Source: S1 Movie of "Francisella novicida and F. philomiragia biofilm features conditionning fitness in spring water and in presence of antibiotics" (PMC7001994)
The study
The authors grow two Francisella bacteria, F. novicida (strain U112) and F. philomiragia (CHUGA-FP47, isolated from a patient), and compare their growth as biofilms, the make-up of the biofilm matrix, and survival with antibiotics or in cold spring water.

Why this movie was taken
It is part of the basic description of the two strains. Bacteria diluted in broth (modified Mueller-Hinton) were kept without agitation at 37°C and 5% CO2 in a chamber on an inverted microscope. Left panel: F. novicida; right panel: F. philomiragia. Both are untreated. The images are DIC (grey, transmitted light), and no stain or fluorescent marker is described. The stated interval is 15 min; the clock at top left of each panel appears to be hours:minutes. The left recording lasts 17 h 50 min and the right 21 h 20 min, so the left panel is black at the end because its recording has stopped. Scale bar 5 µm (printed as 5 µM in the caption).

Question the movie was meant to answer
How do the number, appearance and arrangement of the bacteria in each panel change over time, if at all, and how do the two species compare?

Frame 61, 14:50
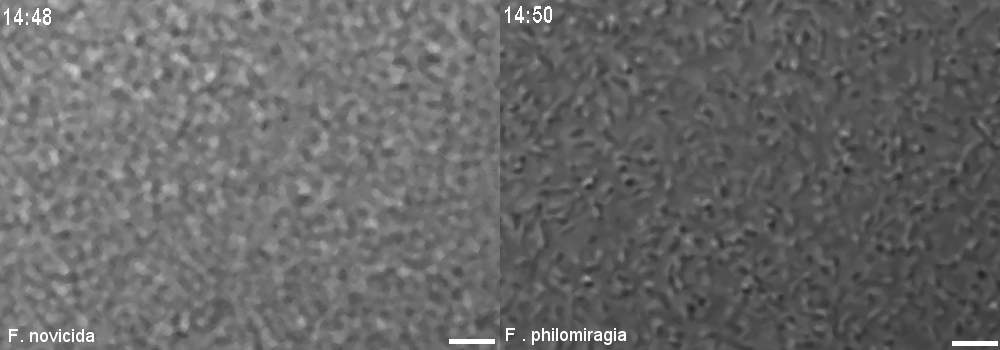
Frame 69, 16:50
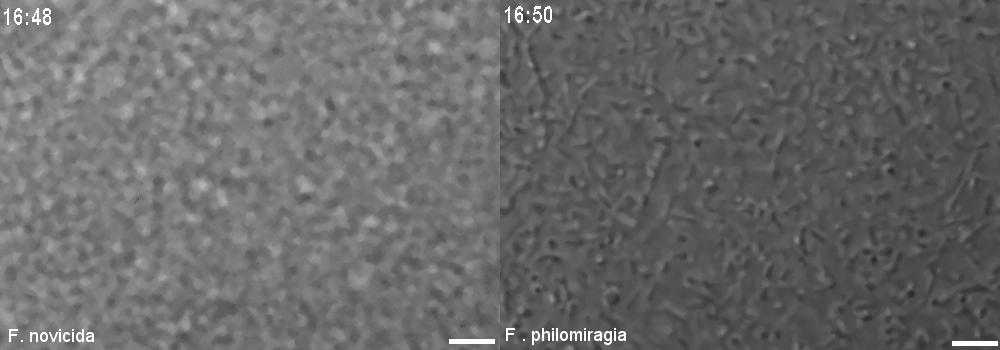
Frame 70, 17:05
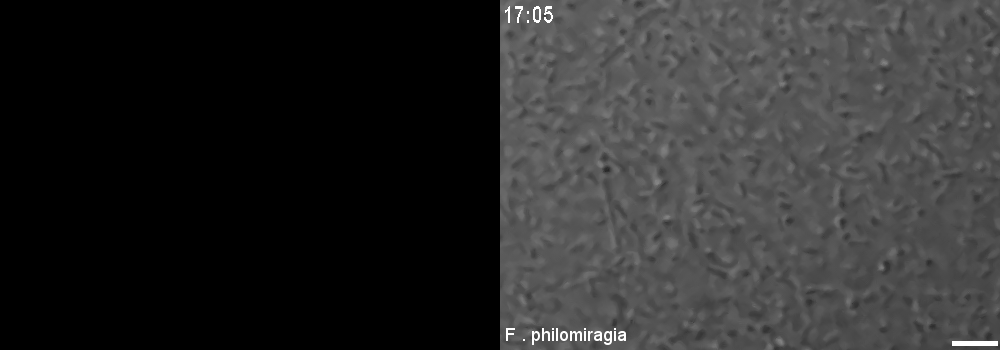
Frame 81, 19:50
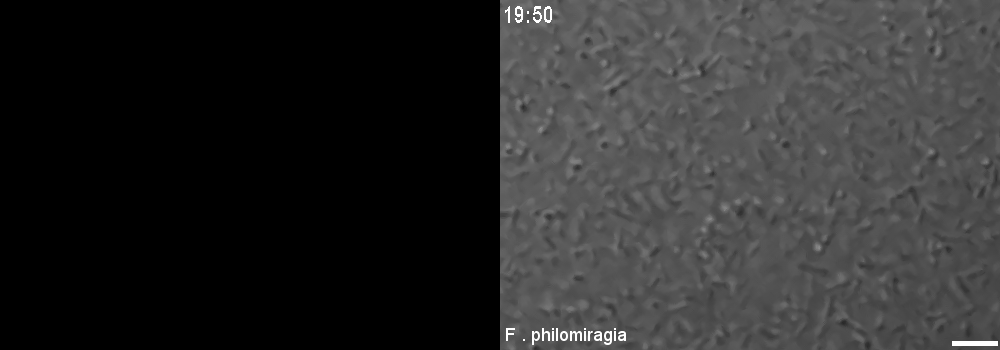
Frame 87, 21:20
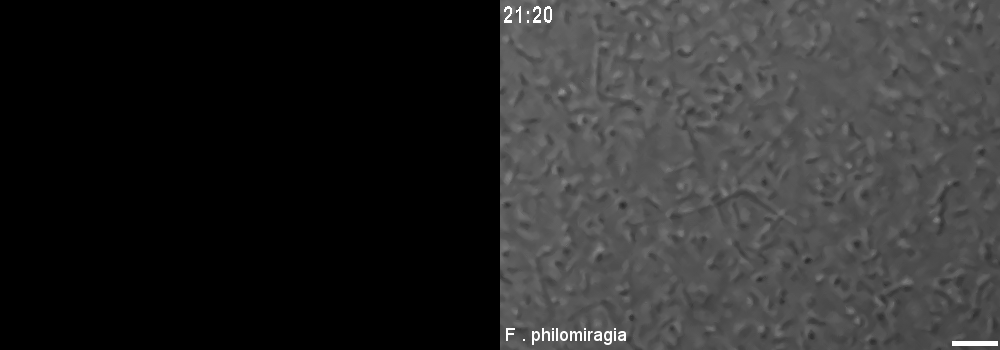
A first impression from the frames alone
Long thread-like bodies recur late in F. philomiragia, up to about 20 µm. Seen: from about 13:50, and repeatedly at 15:50, 16:50, 17:05, 17:50, 18:05 and 21:20, bodies of about 7-20 µm lie among rods of about 2 µm. Most look smooth, one at 16:50 is beaded, and none can be followed to the next view. Nothing comparable stands out before crowding plateaus. Inference: a minority may keep elongating while division stalls as the static culture ages, or daughters may fail to separate. The background mentions no such subpopulation. Long cells could bridge neighbours or survive stress differently, which matters for a study of persistence and antibiotics.

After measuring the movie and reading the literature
Thread-like bodies in ageing Francisella philomiragia culture
In one 21-hour unstirred culture of Francisella philomiragia, threads of about 7 to 21 µm were seen among rods of about 2 µm in 13 of the last 31 frames, but the movie cannot show when they formed or whether each is one long cell, a chain of cells or another organism.

What cannot be said comes first. Nothing in this single DIC recording tells a long cell from a chain or from another organism, and no body can be followed, because frames 15 minutes apart do not match. The start time is also open.

What is seen: Francisella philomiragia is normally a short rod, and the source paper says it rounds up in the biofilm. Yet threads are visible by eye in 13 of the last 31 frames. I traced seven in five frames. The longest, at 17:50, bends gently over about 21 µm; one at 21:20 is 15 µm; the rest are 7-10 µm or only partly clear. Six of seven look smooth, and by eye they are about as wide as nearby rods.

A detector of unbroken straight shadow was compared with shuffled blocks of the same frames, whose highest score in 48 runs was 0.90. Real frames exceed this in 13 of the last 20, in 4 of 11 before those, and in 4 of the first 55, with none in frames 10-41. So the lines are more than chance neighbours in many late frames, but seven of the last 20 frames are ordinary, and so is 15:50, one of the first reader's examples. Earlier shuffles of frame 69 twice reached about 1.0.

Two results limit the claim. Implanted threads with late contrast were recovered in 0 of 6 runs before about 13 h, though 13 of 14 contrast-scaled ones were, and contrast and sharpness drift throughout. Visibility could therefore explain part of the timing. Second, the detector also fires in 6 of 34 F. novicida frames, mostly early rods lying in rows, at scores up to 1.75. A high score alone does not mean a single filament.

Incomplete division is my best reading (70%), evenly split between filaments and unseparated chains. Short chains are already present at 01:15 and in Fig 4A. Alignment, contamination and strands or dirt remain at about 10% each.

The paper does not mention threads in the passages read; Fig 2 stops at 05:15, and Figs 4 and 6 show short cells and clusters at 48 h after washing. The nearest known result is stationary-phase filamentation in Caulobacter; longer rods are noted in a complemented F. novicida mutant. This is a modest lead. Membrane and DNA staining of unwashed samples over 24 h, with an identity check, would decide it. Any link to persistence is untested.

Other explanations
1. Unseparated chains, 35%. For: the beaded body (1 of 7), chains at 01:15 (frame 6 scores 1.00), Fig 4A short chains, Fig 6C chain-like clusters over 10 µm; F. novicida rows score up to 1.75. Against: 6 of 7 traced bodies look smooth, but thin septa would be invisible here.
2. Chance alignment of separate rods, 10% for the whole set. For: 15:50 is at null level; two frame-69 shuffles reached 0.97-1.03; the 7-9 µm examples are weakest. Against: 9 of 9 chosen frames from 68 on (68-70, 72-74, 80, 83, 87) exceed all their own shuffles; these frames were picked after seeing scores or threads. The 21 and 15 µm bodies look continuous.
3. Contaminating organism, 10%. For: no identity test in 21 h. Against: same width and texture as neighbours.
4. Matrix strands, eDNA, outer-membrane tubes or dirt, 10%. For: Francisella makes tubes under amino-acid starvation; a fixed line sits in the F. novicida panel. Against: tubes are thinner than cells (established knowledge), eDNA staining is punctate in Fig 6, and the F. philomiragia bodies are at new places in each frame.
5. Rival for timing only, 40%: threads were there earlier but hidden by focus or contrast. For: 0 of 6 fixed-contrast implants recovered in frames 12-52; frames 45, 48 and 52 already exceed the null. Against: 13 of 14 contrast-scaled implants recovered; sparse frames 2-7 show nothing longer than about 7 µm by eye.

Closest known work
Nearest opened: PMC6703425, Caulobacter crescentus forms a viable filamentous subpopulation in late stationary phase by a division block. Same: a long-cell minority in an old culture in complex medium. Differs: unrelated species, helical cells, much older cultures, mechanism shown. What is left as new: smooth threads up to about 21 µm in static, untreated F. philomiragia at 14-21 h, nature untested.
PMC6587636 (opened): F. novicida slt mutant has altered, clumped and fused cells, and a small part of the complemented strain had much longer rods than wild type. Differs: mutant, other species, exponential phase.
PMC12153307 (opened): F. novicida outer-membrane tubes under amino-acid starvation; not cell-width.
PMC10538626 (opened): F. philomiragia isolate, very small coccobacilli of diverse morphology; no filaments in the passages found.
PMC4877389 (opened): F. philomiragia infection; no filaments in the passages found.
PMC5965867 (not opened, abstract): Lactococcus lactis filaments in biofilm.
The original species description and the 2010 F. philomiragia biofilm paper were not available, so absence from print is not claimed.

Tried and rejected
Tracking: impossible, consecutive frames uncorrelated. Unnormalised line counts: follow crowding, peak near 9 h without visible threads. Counts of detections over a normalised threshold: do not separate 13-16 h from 17-21 h, so no rate is claimed. First null used 20 angles against 24 for the real frames, an unfair comparison; replaced by a matched null in checks. My earlier statement that frame 69 is barely above its null came from two shuffles; three more did not repeat it, and both results are given. Using F. novicida as a clean negative: rejected. First reader's 13:50 onset and 'nothing comparable before': not supported as biology, since 4 of 55 earlier frames exceed the null and fixed-contrast threads would be missed.

